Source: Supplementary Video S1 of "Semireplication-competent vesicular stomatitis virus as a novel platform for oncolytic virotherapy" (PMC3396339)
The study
The authors split the genes VSV needs to multiply between two defective vectors, each lacking a different essential gene, so that by design infectious progeny can be made only in a cell carrying both. They test such pairs in cell culture and in mice.

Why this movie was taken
It follows one pair in a culture of BHK-21 baby hamster kidney cells, infected with both vectors at a multiplicity of infection of 0.05. VSV*ΔG lacks the envelope gene G and expresses eGFP (green); VSVΔL-DsRed lacks the polymerase gene L and expresses DsRed (red). In the overlay, a cell with both signals can look yellow to orange. The large panel is the fluorescence overlay; the greyscale inset at upper right appears to be a transmitted-light view of the cells (the paper does not describe it, and whether it shows exactly the same field is not stated). Fluorescence time lapse over 24 h after infection, 235 frames; frame interval and scale are not stated, and no clock is printed.

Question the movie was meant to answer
Do green and red signals appear in the culture, when and in which cells, and does the appearance of the cells change over time?

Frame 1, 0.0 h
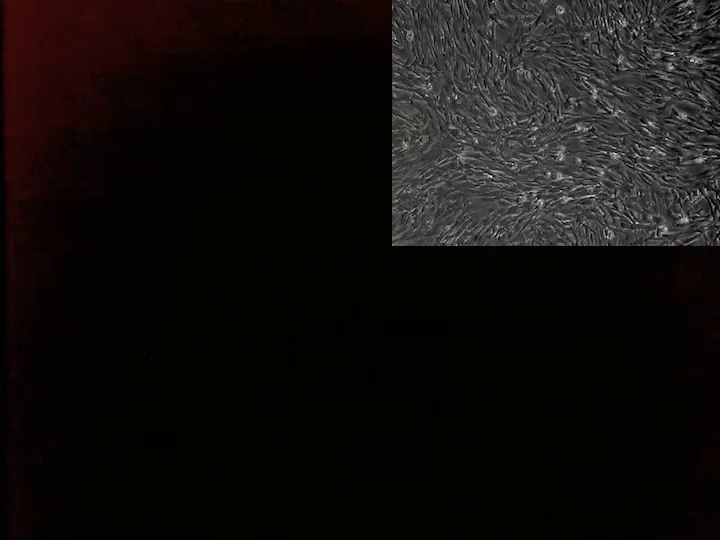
The BHK-21 cells form a nearly confluent fibroblast-like monolayer that has just met two crippled viruses. VSV is a negative-strand RNA virus whose genome is copied in the cytoplasm by the polymerase L with its cofactor P, on RNA coated by N; G on the particle surface binds and enters the next cell. VSV*ΔG keeps L, so it should transcribe and replicate alone and fill its host with eGFP, but release no infectious progeny. VSVΔL-DsRed keeps G but lacks L; the few polymerases carried in by the particle allow only limited transcription, so strong DsRed probably requires L from the partner. A cell holding both should make both kinds of particle, and spread then depends on the two reaching the same cells again. If 0.05 applies to each vector, chance co-infection would be only about 1 cell in 400.

For now neither reporter is detectable in any cell, as expected before viral mRNA is translated and the fluorophores mature; the diffuse DsRed-channel glow near the edges has no cell shape and is background. In the inset, the spindle-shaped cells lie aligned in swirling tracts, with scattered rounded, refractile ones, probably dividing or loosely attached, so the layer shows no widespread cytopathic effect.

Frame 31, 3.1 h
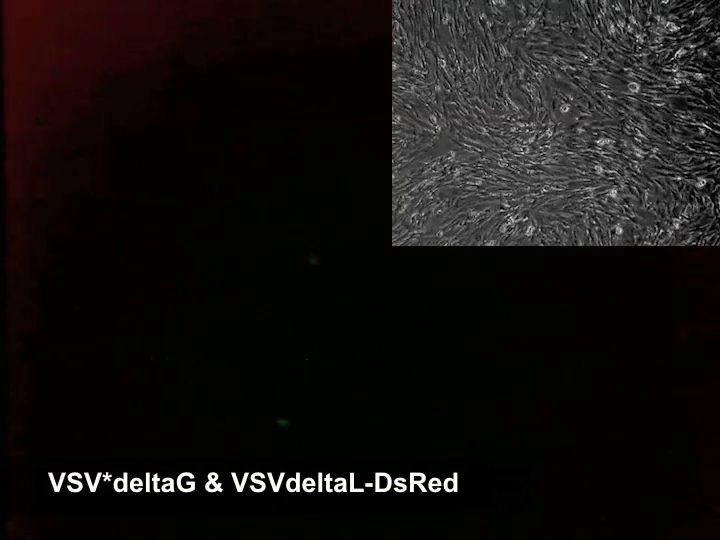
The first infected cells have begun to make enough viral protein to see: two well-separated BHK-21 cells now show faint eGFP, one barely detectable at about 2.6 h and both clear by 3.1 h. The lag fits VSV's known fast cycle. G-mediated uptake and fusion release the ribonucleoprotein, the carried-in polymerase makes the first mRNAs, and newly made N, P and L then copy the genome, multiplying the templates for eGFP mRNA. These two cells are probably just entering that amplification. Others may carry VSV*ΔG below detection, since entry and early transcription vary from cell to cell.

No cell shows DsRed. This does not exclude co-infection, because DsRed generally matures more slowly than eGFP and should depend on L supplied by the partner. Two isolated cells this early reflect the inoculum, not spread. In the inset, the spindle cells stay attached and aligned while the rounded cells shift places, probably through division and migration, without widespread cytopathic effect.

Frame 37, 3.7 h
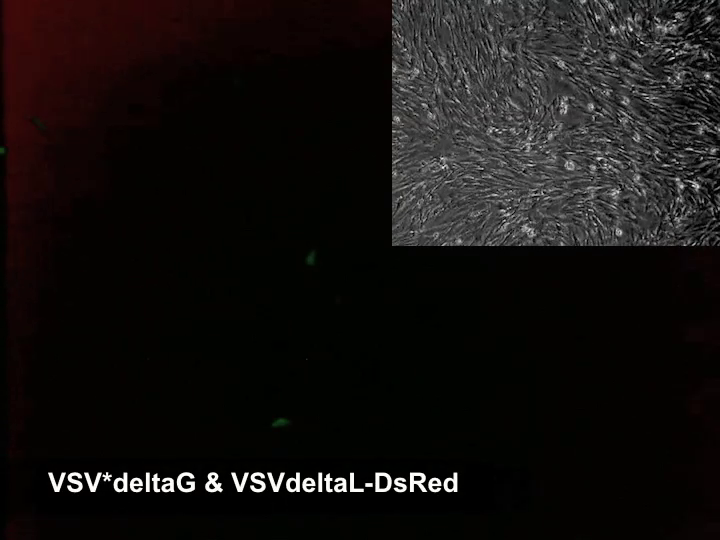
The infected BHK-21 cells are now accumulating viral gene products quickly. In the two cells already reporting VSV\*ΔG, eGFP brightens steadily, mostly after 3.3 h, and now outlines a compact or tapered cell body. That rise fits the amplification proposed earlier: new N, P and L probably turn out more genomes, each a further template for eGFP mRNA, although fluorophore maturation also contributes. A third cell, at the edge of the field, becomes detectable at about 3.2–3.3 h and brightens faster than the first two, reaching a similar level by 3.7 h; one or two other spots are still too faint to call. Its distance from the first two, and the hours a new infection needs to become visible, point to a slower start from the inoculum rather than spread.

DsRed is still absent from all cells, so co-infection remains untested. In the inset, one rounded cell becomes a doublet at 3.6–3.7 h, probably dividing, and another rounds up nearby, while the monolayer stays intact.

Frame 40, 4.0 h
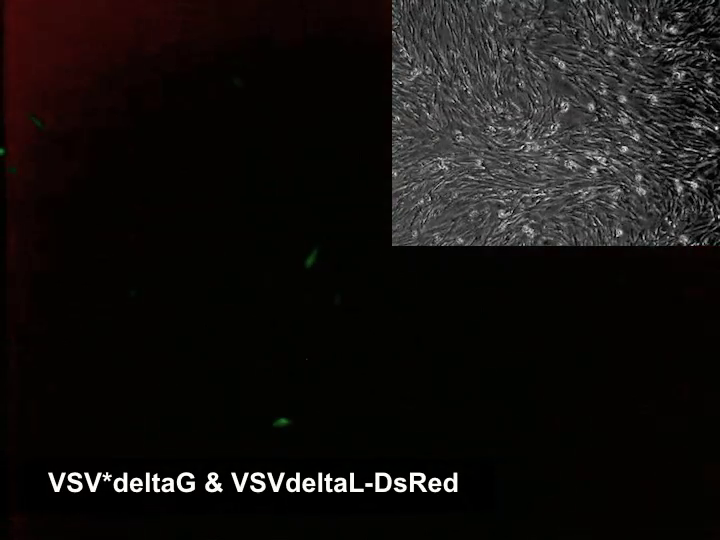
More BHK-21 cells are crossing the detection threshold for VSV\*ΔG expression, a staggered first wave of infection. Near the cell at the field's edge, a spindle-shaped cell shows clear eGFP along its body by 4.0 h, and a smaller, fainter cell next to that edge cell has been visible since about 3.8 h. Two or three others are only just emerging. The stagger probably reflects differences in entry time, early transcription and host-cell state. The close pair at the edge does not indicate spread: their signals appear only about half an hour apart, too short for a new replication cycle. Neighbouring inoculum infections, or division of one infected cell, are likelier.

The first two cells brighten further, and the tapered one now shows more of its length as eGFP fills the cytoplasm. No cell shows DsRed above the fluctuating background, so complementation remains undemonstrated. In the inset, another cell rounds up by 3.9 h, possibly for mitosis, while the monolayer stays intact.

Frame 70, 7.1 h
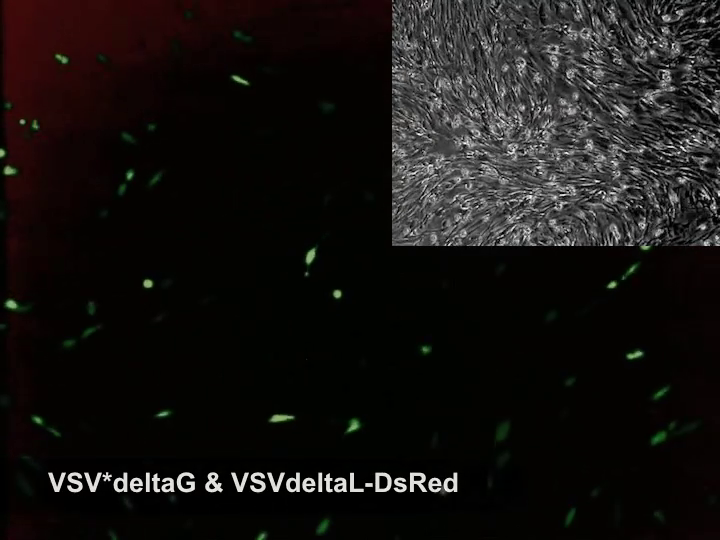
The first wave of VSV\*ΔG infection is now broadly declaring itself: BHK-21 cells with clear or faint eGFP rise from about half a dozen to some forty, most emerging after 5 h. Most probably come from the inoculum, since they are scattered and no ring of new infection surrounds the earliest bright cells. Three aligned neighbours at one side emerge almost together from 5.0 h, again favouring parallel entry. The latest faint cells could include a second round, as progeny released after 3–4 h would have had time to become visible.

The earliest infected cells begin to change shape. The central tapered cell elongates until about 6.1 h, then draws its body in, leaving a thin process with a small bead at its tip; its neighbour, compact since it became visible, is round by about 6.5 h. The spindle cell near the field's edge goes further: from about 6.0 h its eGFP gathers into bright beads, and by 7.1 h it has come apart into separate small bodies. This probably marks early cytopathic effect, as VSV M protein alone makes cells round and detach (PMC4474437). Mitosis could also round a cell or split it in two, but would not readily explain such uneven fragments.

No cell is clearly DsRed-positive; the palest, brightest cells may simply be saturated. The inset shows more refractile rounded cells, but the layer remains attached.

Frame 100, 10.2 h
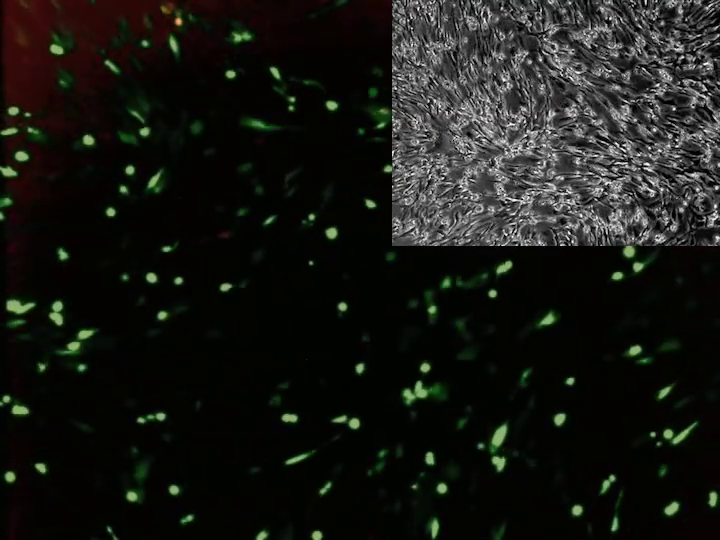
Both vectors are now reporting, and infected BHK-21 cells are losing their spread shape. DsRed first emerges faintly from about 8.3 h in a small cell at the culture's upper margin and is clear by 9 h. Its eGFP rises at the same time and the cell becomes compact by about 10 h; a second mixed cell appears beside it from about 9 h. This is the best evidence so far of co-infection, with L from VSV\*ΔG probably driving VSVΔL-DsRed, and the joint rise shows that DsRed need not trail eGFP by hours. A faint cell nearer the centre shows DsRed with little eGFP from about 9 h; the shorter ΔL genome may be outcompeting its partner there.

eGFP-positive cells rise well past one hundred. From about 8 h the newcomers appear beside existing positive cells more often than random placement would give, and a cluster grows beside an earlier positive cell, so second-round infection becomes likelier, though slow inoculum infections remain possible.

The central tapered cell is round by about 8.3 h, with the tip of its process left behind as a detached bright body. Its neighbour has stayed round since about 6.5 h, far longer than mitosis normally lasts, which favours cytopathic effect. An elongated cell becomes a persistent doublet, by division or lobing. In the inset, refractile cells multiply and the dark spaces between tracts grow more obvious.

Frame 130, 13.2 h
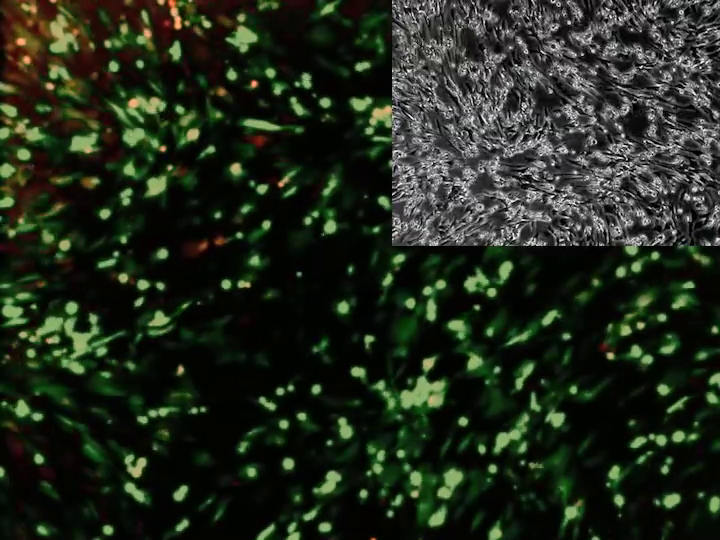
The two vectors are now probably spreading together through the BHK-21 layer by local rounds of infection. eGFP-positive cells rise from well over one hundred to several hundred, and the increase thickens around existing groups, notably the central cluster and one at the side, while poorly infected gaps persist. New hosts beside old ones suggest that progeny carrying G are being released nearby, although late inoculum infections may contribute.

DsRed spreads from a few spots to dozens of cells, most densely at the upper corner, where background also rises. Some round cells show eGFP first and turn mixed by 12.7–13.2 h, consistent with L supply, slower DsRed maturation or later entry of the second vector. The DsRed-dominant cell noted earlier and a neighbour shift toward orange from 11.7 h, supporting co-infection with unequal expression; another stays mainly DsRed. Many clustered cells lack visible DsRed, so they may hold VSV\*ΔG alone or too little DsRed to see.

More elongated infected cells round up, and in the inset dark gaps enlarge among refractile cells, consistent with advancing cytopathic effect.

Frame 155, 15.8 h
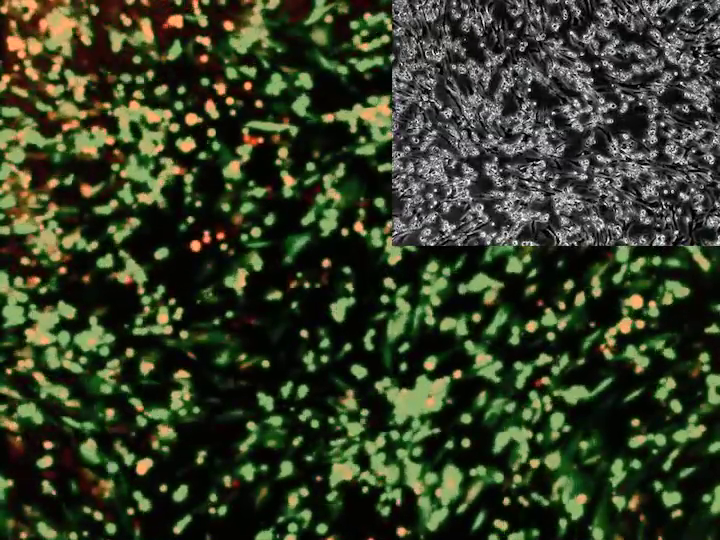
Co-infection is becoming common rather than exceptional, as the two vectors now probably reach the same BHK-21 cells repeatedly. eGFP-positive cells fill much of the space between earlier clusters, and the poorly infected central strip gains positive cells, though dark patches remain. Cells with visible DsRed rise from dozens to more than two hundred, most steeply after 14.6 h. They are densest at the upper corner but now appear throughout the field, nearly all with eGFP. As local virus output rises, a cell is more likely to receive both genomes, so complementation would feed itself; DsRed maturation in cells already co-infected probably adds to the increase.

Cytopathic effect advances with it. The DsRed-rich group left of centre draws in from dim, elongated shapes to bright, round bodies between 15.0 and 15.8 h; rounding also concentrates fluorophore, so the brightening need not be all new synthesis. One strongly eGFP-positive cell nearby stays elongated, showing that rounding can lag expression. In the inset, spindle tracts break up and refractile round cells multiply around wider gaps, but this cannot distinguish rounding from death.

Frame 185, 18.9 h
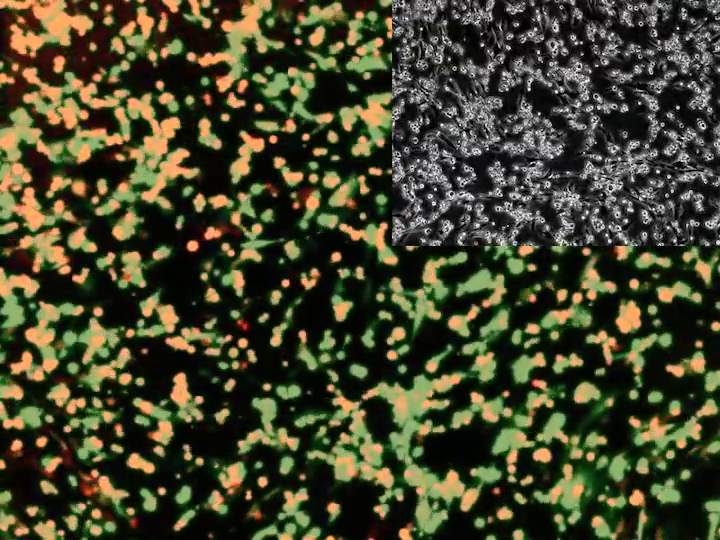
Infected BHK-21 cells are converting to the mixed state faster than new cells are being recruited. The area occupied by eGFP almost stops growing by about 17.3 h, whereas the area showing DsRed nearly triples between 15.8 and 18.9 h. On the DsRed-rich side about half of the brightly labelled cell area is now mixed, against about a fifth at 15.8 h, and roughly a third elsewhere. Late entry of VSVΔL-DsRed is possible, but VSV superinfection is thought to be effective only for about the first 3 h (PMC4984635), so many cells probably took up both vectors earlier and show DsRed late, because it matures slowly and its template needs L.

The elongated cell noted earlier starts to retract at about 18.2 h and has lost over half its length by 18.9 h, just as DsRed becomes perceptible in its body. Rounding concentrates fluorophore, so it may have unmasked DsRed already present. Other cells still look eGFP-only.

The layer is also losing continuity. In the inset, bare dark ground widens from about 4% to 11% of the area as refractile round cells replace spindle tracts, probably because rounding cells lose adhesion and neighbours retract. The fluorescence panel cannot show this by itself, since uninfected cells are dark there too. This is advanced cytopathic effect, though rounding alone does not prove death.

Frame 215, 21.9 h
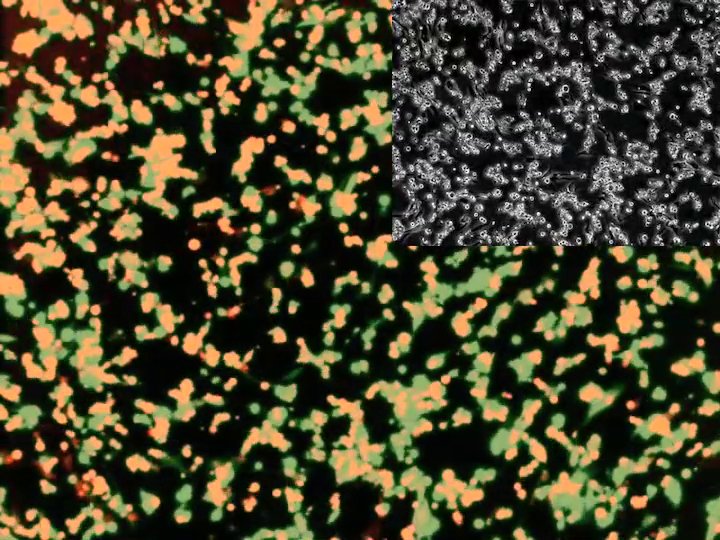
The culture has moved from recruiting new hosts to finishing infections already under way. Few BHK-21 cells newly turn eGFP-positive, but DsRed keeps rising in cells that already carried eGFP, so mixed cells now predominate on the DsRed-rich side and are frequent elsewhere. One large clump there becomes mostly mixed, partly as separate mixed groups merge and partly as eGFP-only members convert, though a shrinking eGFP-only patch persists at one end. Continued transcription from complemented VSVΔL-DsRed genomes and slow DsRed maturation probably both contribute; signal saturation hides any further rise in the brightest cells.

Two late-rounding cells differ. The elongated cell followed earlier is round by about 19.5 h and turns clearly mixed as it contracts. A pointed cell elsewhere retracts from about 20 h, is still tapered at 21.0 h and is round by 21.4 h without clear DsRed. VSV\*ΔG alone may therefore suffice for rounding, as expected if its M protein drives it. In the paper's companion film of VSV\*ΔG alone, isolated eGFP-positive cells also change from elongated to round, which supports this.

Rounded cells gather into tighter clumps. In the inset, bare ground widens to nearly a fifth of the area, consistent with lost adhesion to the dish, but some spindle cells persist among the clumps, so destruction of the layer is incomplete.

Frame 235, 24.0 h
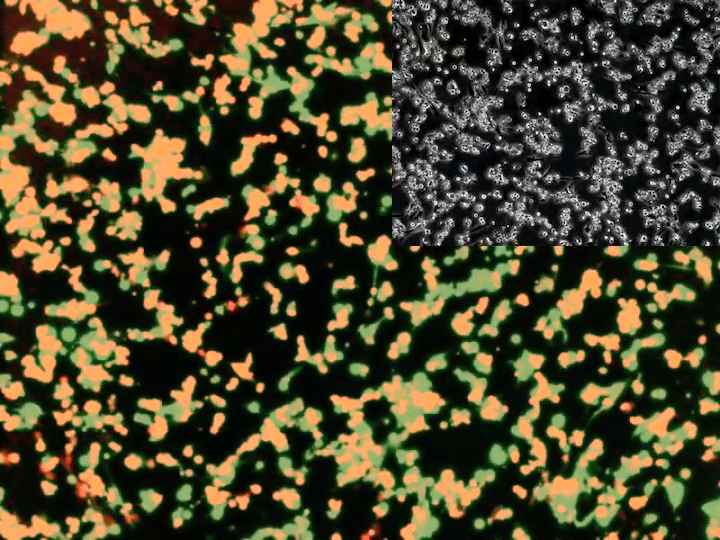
The infection is close to exhausting its hosts. Most change now happens inside BHK-21 cells already infected: some eGFP-only members of clumps, including the large one on the DsRed-rich side, become mixed by 24.0 h, continuing the slow DsRed rise. Recruitment has not quite stopped, since a few thin, spread cells or processes become visible with eGFP from about 23 h, probably late infections of surviving spindle cells. A substantial eGFP-only minority remains, perhaps never successfully entered by VSVΔL-DsRed. A few small bodies stay mainly DsRed; unequal genome competition or loss of eGFP from dying cells could explain them.

Round cells shift and pack together, leaving wider gaps, while the inset still holds some spindle cells. From a handful of positive cells to near-complete involvement in a day, the culture behaves as expected if the two vectors complement each other. The paper's companion film of VSV\*ΔG alone strengthens that reading: only about ten isolated cells become clearly eGFP-positive, no foci form and the monolayer stays intact. VSVΔL-DsRed alone and titres are not shown, so complementation remains an inference, and rounding still does not prove death.

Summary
Two defective VSVs share one replication system in BHK-21 cells. VSV\*ΔG supplies polymerase L and VSVΔL-DsRed supplies G, so a doubly infected cell should release both particles and pass the pair on. The monolayer starts intact and dark. eGFP becomes clear in two isolated cells by 3.1 h, about half a dozen by 4 h and some forty by 7.1 h, probably mostly a staggered first wave from the inoculum. DsRed emerges faintly at about 8.3 h and is clear by 9 h, when about a hundred cells are eGFP-positive. New positive cells then favour places beside existing ones, suggesting local spread, and number several hundred by 13.2 h. Cells with visible DsRed pass one hundred by about 15 h and two hundred by 15.8 h. After about 17 h the eGFP-positive area hardly grows, and change is mainly rising DsRed in cells already carrying eGFP. Infected cells start to round, and one breaks up, between 6 and 7 h; by 24 h most cells are round and clumped, with bare ground between them, though some spindle cells persist. This is advanced cytopathic effect, probably driven partly by M protein.

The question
Both signals appear, and the movie shows this clearly. eGFP comes first, in scattered cells, some spindle-shaped (4.0 h). DsRed follows from about 8.3–9 h, mostly in cells that also carry eGFP (10.2 h), and mixed cells are widespread by 18.9 h and predominate at 24.0 h. An eGFP-only minority remains. Cell appearance also changes, from aligned spindles to round, clumped bodies with gaps between them.

It answers only partly which cells hold which vector: saturation, touching cells and uneven DsRed background limit single-cell calls, and absent fluorescence does not prove an absent genome. The paper's companion film of VSV\*ΔG alone shows about ten isolated positive cells, no spread and an intact monolayer, so spread here very probably needs the second vector. Its dose and display may differ, and some of the forty cells seen by 7.1 h could already be second-round. VSVΔL-DsRed alone and titres are not shown, so complementation is well supported rather than proved; cell death is not proved.

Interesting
First, many eGFP-positive cells turn mixed hours later, yet in the first mixed cell both reporters rise together from about 8.3 h. Late superinfection, an unequal start between the two genomes, and slow DsRed maturation could each contribute; one long cell turned mixed only as it rounded, so concentration of fluorophore also matters. The sequence is clear, the cause uncertain. Adding VSVΔL-DsRed at set times after VSV\*ΔG, with genome-specific RNA FISH and matched-maturation reporters, would separate these.

Second, a few cells are mainly DsRed, one from about 9 h. The shorter ΔL genome may outcompete its helper, as defective VSV genomes compete with intact ones (PMC4984635), or late in infection dying cells may lose eGFP. I am moderately sure of the early case. Single-cell RT-qPCR of both genomes would test competition.

Third, eGFP-only patches persist longer away from the DsRed-rich side. Local founders may release different vector ratios, making co-transmission patchy. Confidence is low, because DsRed background is also higher on that side. Flat-field-corrected imaging of several fields, with and without a semisolid overlay, would test this.

